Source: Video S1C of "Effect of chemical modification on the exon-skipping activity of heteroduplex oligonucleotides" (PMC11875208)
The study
The authors pair locked nucleic acid (LNA)-based splice-switching oligonucleotides (SSOs) with complementary strands of differing sugar chemistry, linkage and length, and test how the design of the complementary strand affects exon skipping and behaviour inside cells.

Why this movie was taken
It is one of a series comparing complementary strands, with single-stranded SSO and reagent-only controls. Here HEK293 cells were transfected with 10 nM duplex containing R4, an RNA-based strand with phosphorothioate linkages throughout, using Lipofectamine RNAiMAX. Single panel, one field of view, 20x: merged phase contrast (grey), 6-FAM on the SSO (green) and Alexa 647 on the complementary strand (red); yellow means both are present at the same place. Hoechst was added to the cells but is not part of this merge. Imaging began immediately after transfection, one image every 30 min until 24 h (49 frames). Scale bar 100 µm.

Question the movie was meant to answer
Where are the two labelled strands over the day after transfection, and does the signal of either change with time?

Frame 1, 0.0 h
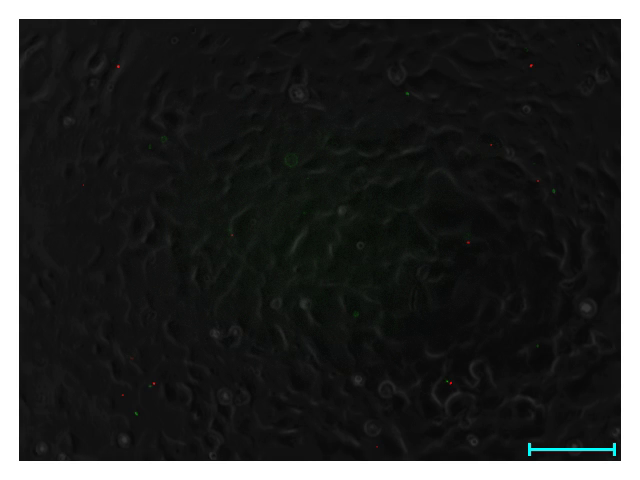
HEK293 cells, an adherent human kidney-derived line, form a nearly continuous sheet here, with flattened cell borders visible by phase contrast and scattered rounded cells that may be dividing, loosely attached or dying. They have just received duplexes packed with cationic lipid. From other work, such lipoplexes settle on the cell surface, are endocytosed and occasionally breach the endosome. The SSO must part from its complementary strand to base-pair with nuclear pre-mRNA and redirect splicing. In FRET imaging of a related DNA/RNA heteroduplex, the strands separated in early endosomes just before release, and both then entered the nucleus [PMC7933600]; whether R4 behaves this way is unknown. R4's phosphorothioate linkages should slow its breakdown by nucleases, so the movie asks whether the 6-FAM-labelled SSO and Alexa 647-labelled R4 stay together, separate or fade. 6-FAM also dims in acid, whereas Alexa 647 largely does not, so losing 6-FAM signal need not mean losing SSO.

At this moment delivery has barely begun: the cells show no evident cytoplasmic or nuclear filling with either strand, only sparse puncta. Most carry one label, but a few 6-FAM and Alexa 647 spots lie side by side; these may be single drifting lipoplexes that moved between channel exposures, so the separation does not establish strand dissociation. Faint 6-FAM rings are probably out-of-focus floating particles. The diffuse central haze also appears in companion wells given 6-FAM SSO but not in the label-free one, so it is probably labelled SSO still in the medium.

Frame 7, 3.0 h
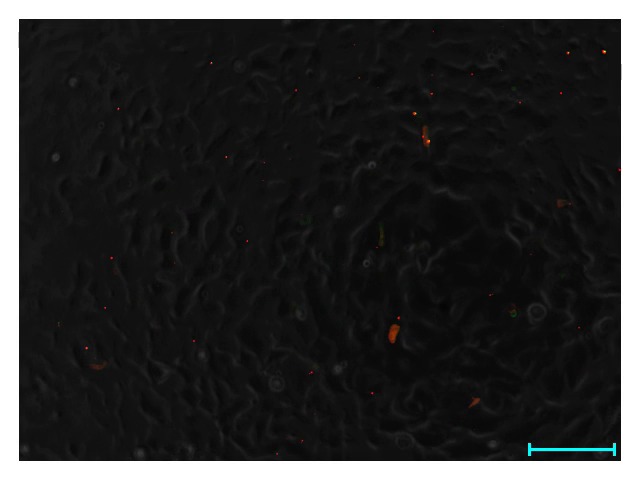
A few cells now release duplex or its separated strands from endosomes, and both labels reach what are probably their nuclei. The first double-labelled body appears by 1 h, where a punctum sat at 0.5 h, and a second begins by 1 h and is fuller by 1.5 h. A third cell shows two stages: a faint SSO-leaning body beside a double-labelled punctum at 1-1.5 h, then an abrupt, bright fill with both strands by 2 h, the punctum remaining alongside. In a related heteroduplex, cytosolic signal was drawn into the nucleus within minutes of release [PMC7933600], which fits such jumps between frames. Without Hoechst here, nuclear identity is inferred from size and shape. Puncta become more numerous, and many carry SSO and R4 together, consistent with side-by-side spots being moving lipoplexes.

One central cell shows mainly SSO from 0.5 h and gains visible R4 by 2.5 h, so strand ratio varies between cells. At 2.5 h, several faint SSO-leaning bodies appear across the sheet and mostly vanish again by 3 h. Two of three companion heteroduplex movies brighten in that same frame, so detection changed rather than delivery; it suggests that more cells already hold a little SSO than usually show. Most cells remain unfilled.

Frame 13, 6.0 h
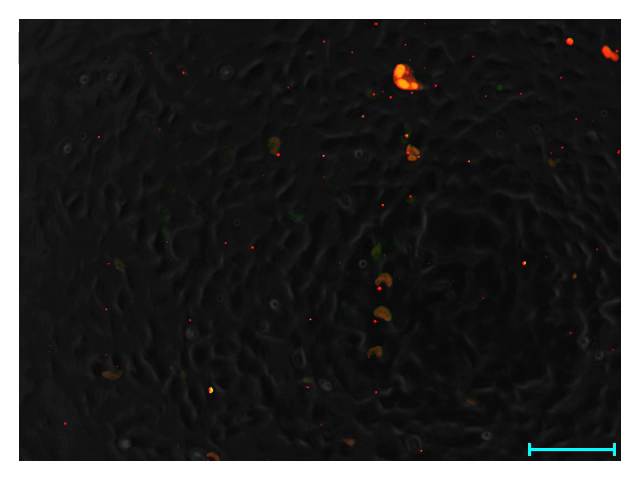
More endosomes now release duplex, so new double-labelled, nucleus-sized bodies join those filled earlier, though most HEK293 cells remain unfilled. The most dramatic delivery follows a bright double-labelled punctum at 4.5 h: by 5 h a cell there carries intense SSO and R4 in several rounded compartments, with weaker, R4-rich signal around them. This is probably a very large dose reaching a lobed or multiple nucleus, although swollen, cargo-filled vesicles or a dying cell would look similar. In the central column, another double-labelled punctum at 4.5 h gives way by 5 h to a notched body.

Several filled bodies are kidney-shaped, with R4-rich puncta in the notch. They are probably nuclei indented on the side where endosomes gather, which supports the nuclear reading. The cell that filled brightly at 2 h has lost about 40% of its R4 signal while its SSO signal is nearly unchanged, and the central SSO-leaning cell has lost most of the R4 it had gained. Neither is saturated, so strand separation followed by R4 loss or export is plausible, though loss of the R4 dye alone would look the same.

Near the sheet's edge of view, a compact R4-dominated body appears by 4 h and persists, possibly retained lipoplex whose 6-FAM is acid-quenched.

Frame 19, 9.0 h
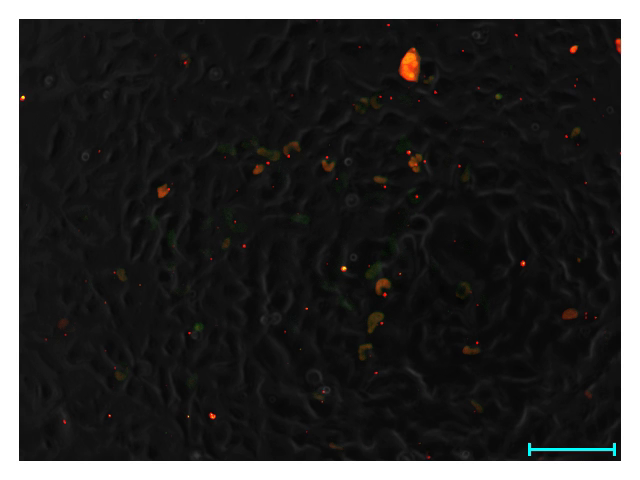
More HEK293 cells breach loaded endosomes and fill their probable nuclei, while cells filled earlier lose R4 faster than SSO. In one cell far from the central group, a bright punctum at 7.5 h already sits in a faint double-labelled body, which fills more strongly by 8 h, so this release seems to begin weakly and grow. Most new bodies have R4-rich puncta beside them, probably the remaining endosomal cargo.

In the central column of filled cells, two shift toward SSO, their R4 down by about a quarter since 6 h with SSO steady or slightly up, while a third, notched cell keeps strong R4. Exposure drift alone cannot explain neighbours diverging in the same frames. The third filled last, by 5 h against 2 and 4 h, so the difference may simply reflect time since release; fresh release from the bright punctum in its notch could also top it up. Strand separation followed by R4 breakdown or export is plausible, but dye loss remains possible.

The most heavily loaded cell moves, elongates by 8.5 h and then broadens, which makes a dying cell less likely. Its rounded compartments stand out less from an increasingly bright, R4-rich surround, suggesting further release or redistribution, though saturation and focus blur this.

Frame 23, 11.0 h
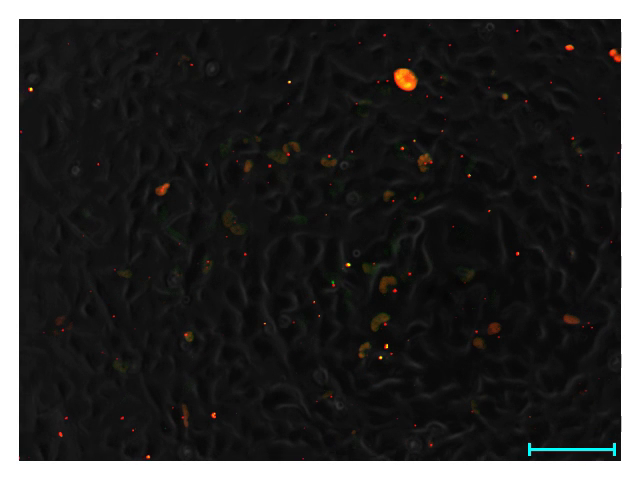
Endosomal release continues in HEK293 cells, while the most heavily loaded cell rounds up and contracts. It changes from a tapered shape at 9 h to a rounded one by 9.5 h, and its bright area falls from about 710 to 575 square micrometres by 11 h, keeping intense SSO and R4 in its mottled interior. Rounding before mitosis, partial detachment and toxic stress could each do this, so my earlier argument against a dying cell now looks weaker.

New double-labelled bodies include an elongated, R4-rich one at 9.5 h and a pale body at 10 h that later resolves into two lobes, possibly adjacent or paired nuclei. An R4-rich body by 10.5 h sits beside a dimmer one; their unequal signals favour a separate fill over division of one nucleus.

The notched central body loses about a third of its R4 signal while SSO holds, although a punctum remains nearby, so any resupply is not keeping pace. Six hours after filling it reaches the same strand ratio as its older neighbour did six hours after its own fill, which suggests that R4 fades with time since release. However, two small SSO-dominant bodies shift toward R4, showing that strand ratios do not change in one direction everywhere. Double-labelled puncta still appear, probably late-settling lipoplexes.

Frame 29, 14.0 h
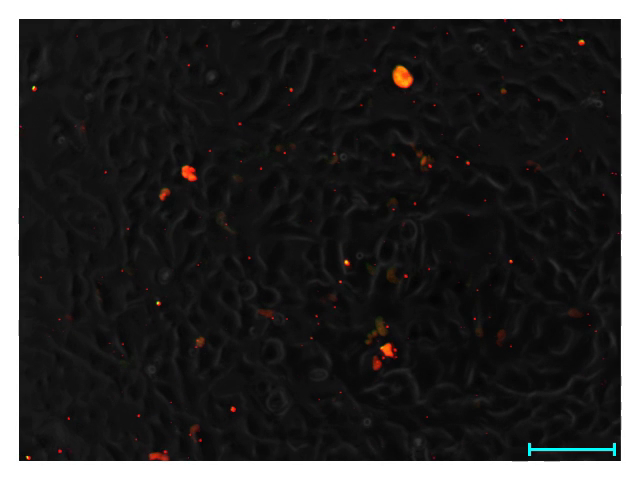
Endosomes keep releasing duplex well into the second half-day, so delivery is still asynchronous. Near the central column, a body fills beside bright puncta by 11.5 h, intensifies by 12 h and is joined by an R4-rich neighbour by 12.5 h. An elongated body fills by 12 h where a punctum had sat. Farther away, a double-labelled punctum present from 12.5 h gives way by 14 h to an intense lobed body, so this cargo was visibly retained for at least an hour before probable rupture. Another bright double-labelled punctum beside the central column has sat in place since 8.5 h without any surrounding haze, so cargo can wait more than five hours unreleased.

Many older bodies, including the two-lobed and notched ones, now lose both signals. SSO also falls by roughly a fifth to a third in companion movies between 12 and 14 h, so part of that drop is probably imaging rather than clearance. The elongated body, bright at 12 h, has also dimmed by 14 h, and export, dilution, degradation or bleaching could contribute.

The most heavily loaded cell keeps contracting, from about 575 to 490 square micrometres, without visibly dividing, making ordinary mitotic rounding less likely than stress, mitotic arrest or detachment.

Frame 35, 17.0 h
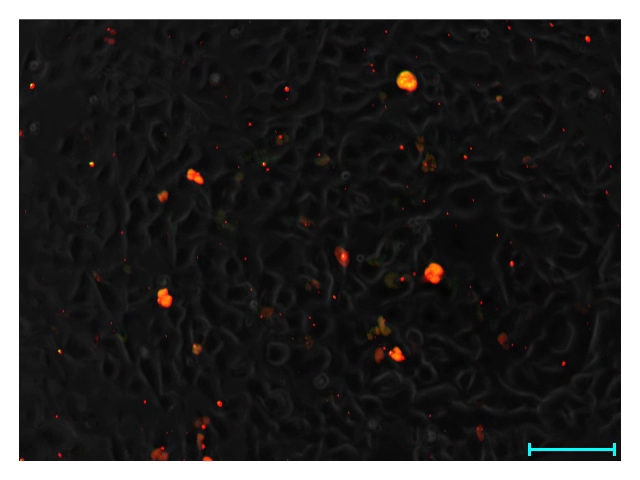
Delayed endosomal release now plays out in visible steps. Two well-separated double-labelled puncta, one in view since 13 h and the other since 14.5 h, gain R4-rich haze at 16 and 16.5 h, after about 3 and 2 h, and within one further frame each becomes an intense, lobed double-labelled body. A limited leak followed by fuller rupture would explain this; the early R4 bias could mean some R4 is already free of SSO, or just that weak 6-FAM is harder to detect.

A third cell departs from this: the punctum held since 8.5 h leaks R4-rich signal from 14.5 h, fills a nucleus-sized body only gradually, roughly doubling its R4 by 17 h, and remains inside, suggesting partial release after about six hours of retention. The strongest fills are repeatedly lobed, unlike the usual oval HEK293 nucleus, so swollen vesicles or stressed, fragmenting nuclei remain possible.

The most loaded cell contracts a little further, undivided. Its signal shifts slightly toward SSO, but R4 saturates the display there while the cell shrinks and its total SSO barely changes, so concentration, not R4 loss, can explain the shift. Several older bodies fade to faint, SSO-leaning remnants, consistent with faster R4 loss there.

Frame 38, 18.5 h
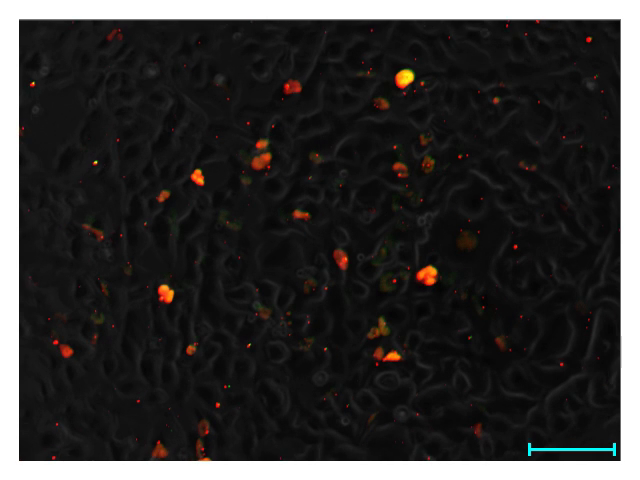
Several HEK293 cells fill their probable nuclei within an hour. Beside the upper central group, a double-labelled punctum at 17 h gains an R4-rich haze by 17.5 h, then gives way by 18 h to a smooth, broad double-labelled oval with R4-rich puncta left at its edge. Higher in the sheet, a cell with only a punctum at 17.5 h holds an R4-rich lobed cluster by 18 h, and a cell far to the side already shows an R4-rich body at 17.5 h. The smooth oval looks like an ordinary nucleus, so lobing is not inherent to filling. These fills precede 18.5 h, when both labels brighten across the sheet and in all three companion heteroduplex movies; that last step is therefore largely a detection change.

Release can probably also repeat in one cell: two faint, previously filled bodies brighten again, one from 17.5 h and the other, elongated, at 18.5 h, although the second coincides with the field-wide rise. Repeated release into one cell has been seen with siRNA lipoplexes [PMC4482072].

The partial-release cell fills further while its punctum stands out less, suggesting continued leakage. The most loaded cell becomes smoother, smaller and SSO-shifted, but with R4 saturated and SSO rising across the field, this shift does not demonstrate R4 loss.

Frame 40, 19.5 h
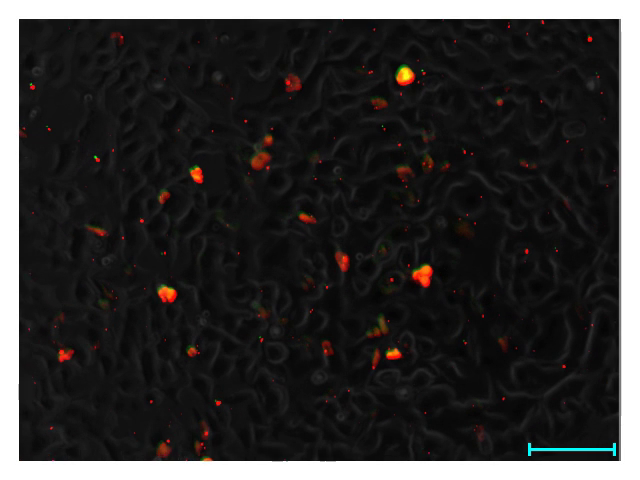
Endosomal release slows, with two clear new fills. In the lower central sheet, where a double-labelled punctum sat at 18.5 h, an R4-rich body forms by 19 h and persists at 19.5 h; beside the upper central column, a small R4-rich body appears at 19.5 h where only a faint SSO streak had been. Their R4 bias again fits an early or partial leak, or SSO too weak to detect.

Filled bodies also change shape. A smooth body near the sheet's far side, filled by 18.5 h, elongates and then becomes multi-lobed by 19.5 h, while a brighter central body rearranges its lobes into a clover. Lobing can therefore develop after release. Nuclear deformation during stress, fragmentation or swelling vesicles could explain it; Hoechst would help separate these.

Faint older remnants and SSO signal dim together at 19.5 h, but the companion heteroduplex movies dim in the same frame, so this is not evidence of clearance. SSO rims at 19.5 h all point the same way, indicating channel offset rather than strand separation. The most loaded cell remains compact and undivided.

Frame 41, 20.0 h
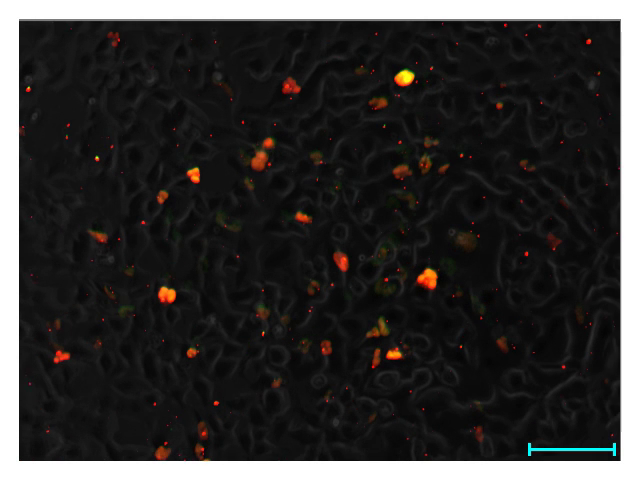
Many early-filled HEK293 cells still hold SSO and some R4 rather than having cleared them. Across the sheet, remnants nearly invisible at 19.5 h reappear together as faint, SSO-leaning nucleus-sized bodies. So many cells would not release cargo in one frame, lobes and puncta also look crisper, and three companion heteroduplex movies brighten in this same frame, so focus or exposure is the cause. Signal in dim cells can thus slip below detection without being lost, although these bodies remain far dimmer and less R4-rich than recent fills.

Real delivery appears small. A faint, angular, R4-rich body emerges in a cell toward the sheet's far side, perhaps a low-dose leak or another cell returning to focus.

The brightest central body keeps its lobes, now more distinct, and other filled bodies resolve into two or three, so the apparent spread of lobing is partly optical. The most loaded cell stays compact, undivided and rich in both strands.

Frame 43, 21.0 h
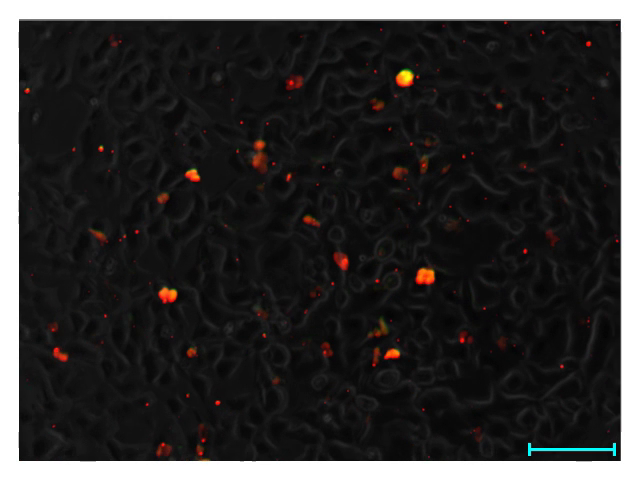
HEK293 endosomes are now delivering little new duplex. The clearest candidate is a cell in the lower sheet, to the side of the central column, where a small punctum at 20 h is brighter and R4-rich by 20.5 h. By 21 h, faint R4-rich patches surround it while the punctum remains, which fits a partial leak rather than the full rupture seen in earlier fills.

Cells filled earlier keep both strands but go on changing shape. The brightest central body passes from a clover to a horseshoe at 20.5 h and a four-lobed block at 21 h with little loss of brightness. A deforming or rotating lobed nucleus could do this, as could shifting swollen vesicles; such distinct rearrangement is hard to attribute to focus alone.

The faint SSO-leaning remnants mostly vanish together by 20.5 h, supporting the view that their reappearance was optical, so neither change measures clearance. The most loaded cell stays compact and undivided; its SSO rim matches the channel offset seen on neighbours.

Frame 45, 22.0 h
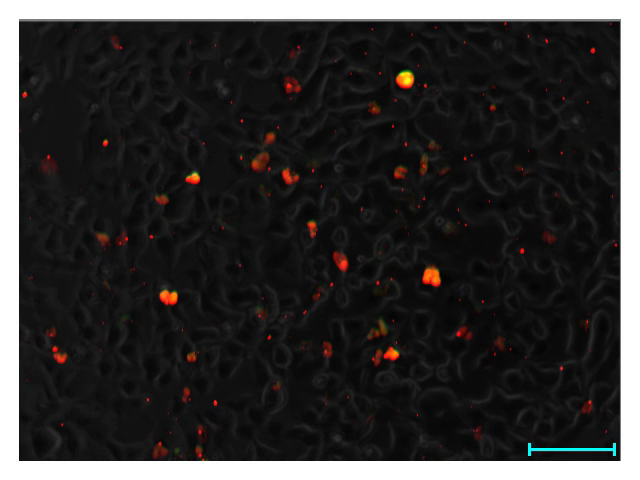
HEK293 endosomes release more duplex after the quieter previous hour. Beside the upper central pair of filled bodies, a small double-labelled structure at 21.0 h gives way by 21.5 h to a lobed, nucleus-sized body, which becomes a brighter crescent by 22.0 h. This fits rupture within one frame interval, followed by further accumulation.

Other cells appear to leak less. R4-rich haze is visible by 22.0 h next to a punctum near the sheet's far side and around puncta beside an older filled body, and a compact R4-rich body appears near the opposite edge. These are probably low-dose releases in which SSO is too faint to detect, though separated R4 would look similar.

The upper central pair moves apart, favouring neighbouring cells over lobes of one nucleus. The brightest central body keeps its lobes while its cleft widens. The most loaded cell becomes nearly circular, about half the area it had when it began rounding at 9-9.5 h, but stays undivided and rich in both strands. Such steady contraction fits a stressed, condensing cell better than one passing through mitosis.

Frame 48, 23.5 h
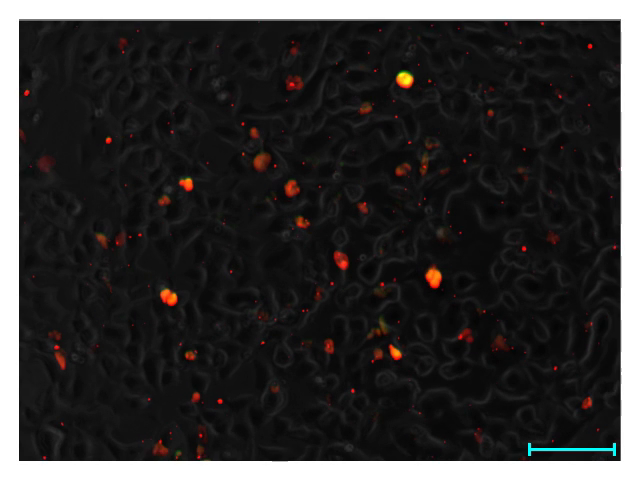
HEK293 endosomes are still releasing duplex near the end of the day. In a previously dark central cell, an R4-rich body forms beside puncta by 22.5 h, spreads into an angular patch by 23.0 h and persists with some SSO. It stays far dimmer than the strongest fills, so this is probably a small dose from a partial leak. A faint body in the lower sheet also becomes compact and brighter by 23.0 h, perhaps from further release or from changing shape.

Filled cells mostly remodel. The crescent closes into a compact, lobed body, the brightest central body narrows from its four-lobed block, and two lower bodies become tapered. Nuclear deformation or shifting vesicles could explain this. The upper central pair keeps separating, as neighbouring cells would.

The most loaded cell stays round and undivided, making ordinary mitosis still less likely. SSO and R4 still coincide in most bright bodies, so no general separation is visible, although co-localization does not prove they remain paired.

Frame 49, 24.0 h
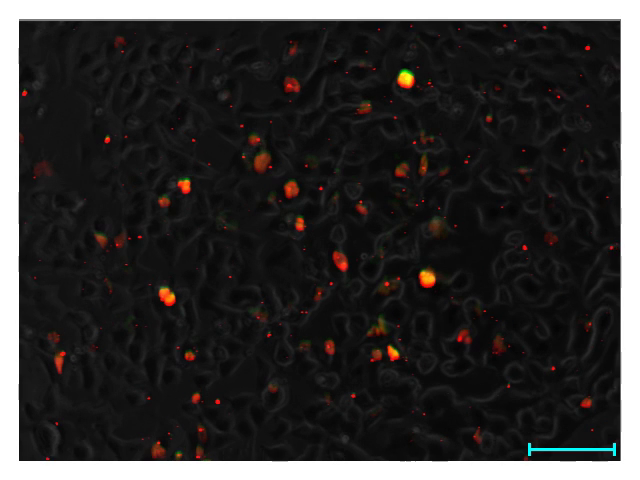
HEK293 cells end the day with both strands retained and no clear new endosomal rupture in this last half hour. A diffuse body near the brightest central one looks broader and slightly stronger in both labels, but faint SSO-leaning remnants rise elsewhere and companion movies brighten in this frame too, so focus or exposure probably explains much of this. SSO rims again share one direction, fitting channel offset.

Filled bodies keep remodelling: the brightest central one rounds up and the lobed body in the central column compacts. The most loaded cell remains round and undivided, at less than half its 9 h area.

Over 24 h, delivery was asynchronous and reached only a minority of cells. R4 persists with SSO in bright bodies, unlike one companion movie whose filled bodies carry mostly SSO; this fits phosphorothioate protection, although fluorescence cannot prove either strand is intact or paired. Older, fainter bodies lean toward SSO, suggesting R4 loss in some cells. Many puncta remain R4-dominant, either cargo trapped in endosomes whose acidity dims 6-FAM, or freed R4 gathering in lysosomes, where more complementary than antisense strand accumulated in a related heteroduplex [PMC7933600].

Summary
Cationic lipid carries the SSO–R4 duplex into HEK293 cells. From other work, endocytosis traps most of it, and occasional endosome breaches let oligonucleotide reach the cytosol and nucleus. At 0 h the cells show only sparse puncta. From 0.5-1 h, single cells fill a nucleus-sized body, often where or beside where a double-labelled punctum sat. Filling is asynchronous and continues to about 23 h; detectable filled bodies number about 10 at 6 h, 20 from 9 to 18 h and 40 at 24 h, a minority of cells. Some fills appear within one 30-min interval; others begin as an R4-rich haze (16-17 h) or brighten slowly (14.5-18.5 h) from a punctum held since 8.5 h. Early-filled bodies lose R4 faster than SSO over the first half-day. Field-wide rises at 2.5, 18.5, 20 and 24 h also occur in companion movies, so they are largely optical. Late bright bodies keep both strands while changing shape. The most heavily loaded cell, filled by 5 h, rounds by 9.5 h and shrinks to less than half its area by 24 h without dividing.

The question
The movie answers this partly. Both strands go from sparse puncta (0 h) to shared nucleus-sized bodies plus many R4-dominant puncta (9, 18.5 and 24 h). Both signals rise in more cells over the day, and R4 remains with SSO in the bright bodies at 24 h, so no general separation or R4 disappearance is seen. In individual cells R4 falls: the body filled at 2 h loses about 60% of its R4 by 11 h with SSO unchanged, and a neighbour filled at 5 h follows. R4's persistence is not a limit of the assay: in one companion movie (mmc3; strand not identified here) most filled bodies carry mainly SSO from 3 h to 24 h. Whether SSO and R4 remain paired or intact is not shown, because co-localization cannot resolve it, 6-FAM dims in acid, channels are offset by about 2 µm late on, R4 saturates in the brightest cells, and nuclei are unmarked here.

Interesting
1. Endosomes may leak before rupturing. Two puncta waited about 2-3 h, gained R4-rich haze (16-16.5 h), then gave way to bright fills; a third waited about 6 h and leaked slowly. The sequence is fairly secure; the early R4 excess could be freed strand or undetected 6-FAM. Galectin-9 imaging every minute, with dyes swapped between strands, would test this.

2. Older filled cells lean toward SSO, suggesting that R4 is lost or exported after the strands separate. Confidence is moderate: two unsaturated neighbours reached the same strand ratio six hours after their separate fills, but an oval filled at 18 h hardly shifts by 24 h, and dye loss is possible. Tracking ratios in z-stacks, with FRET and strand-length analysis of sorted cells, would help.

3. Many bright bodies are lobed and remodel (18.5, 21 and 24 h), and the most loaded cell rounds and contracts for 15 h without dividing. This could be dose-related nuclear stress or death, mitotic arrest or swollen vesicles. The shapes are clear, the cause is not. Hoechst, lamin, caspase and phospho-histone H3 imaging across doses, with lipid-only and SSO-only controls, would separate these.

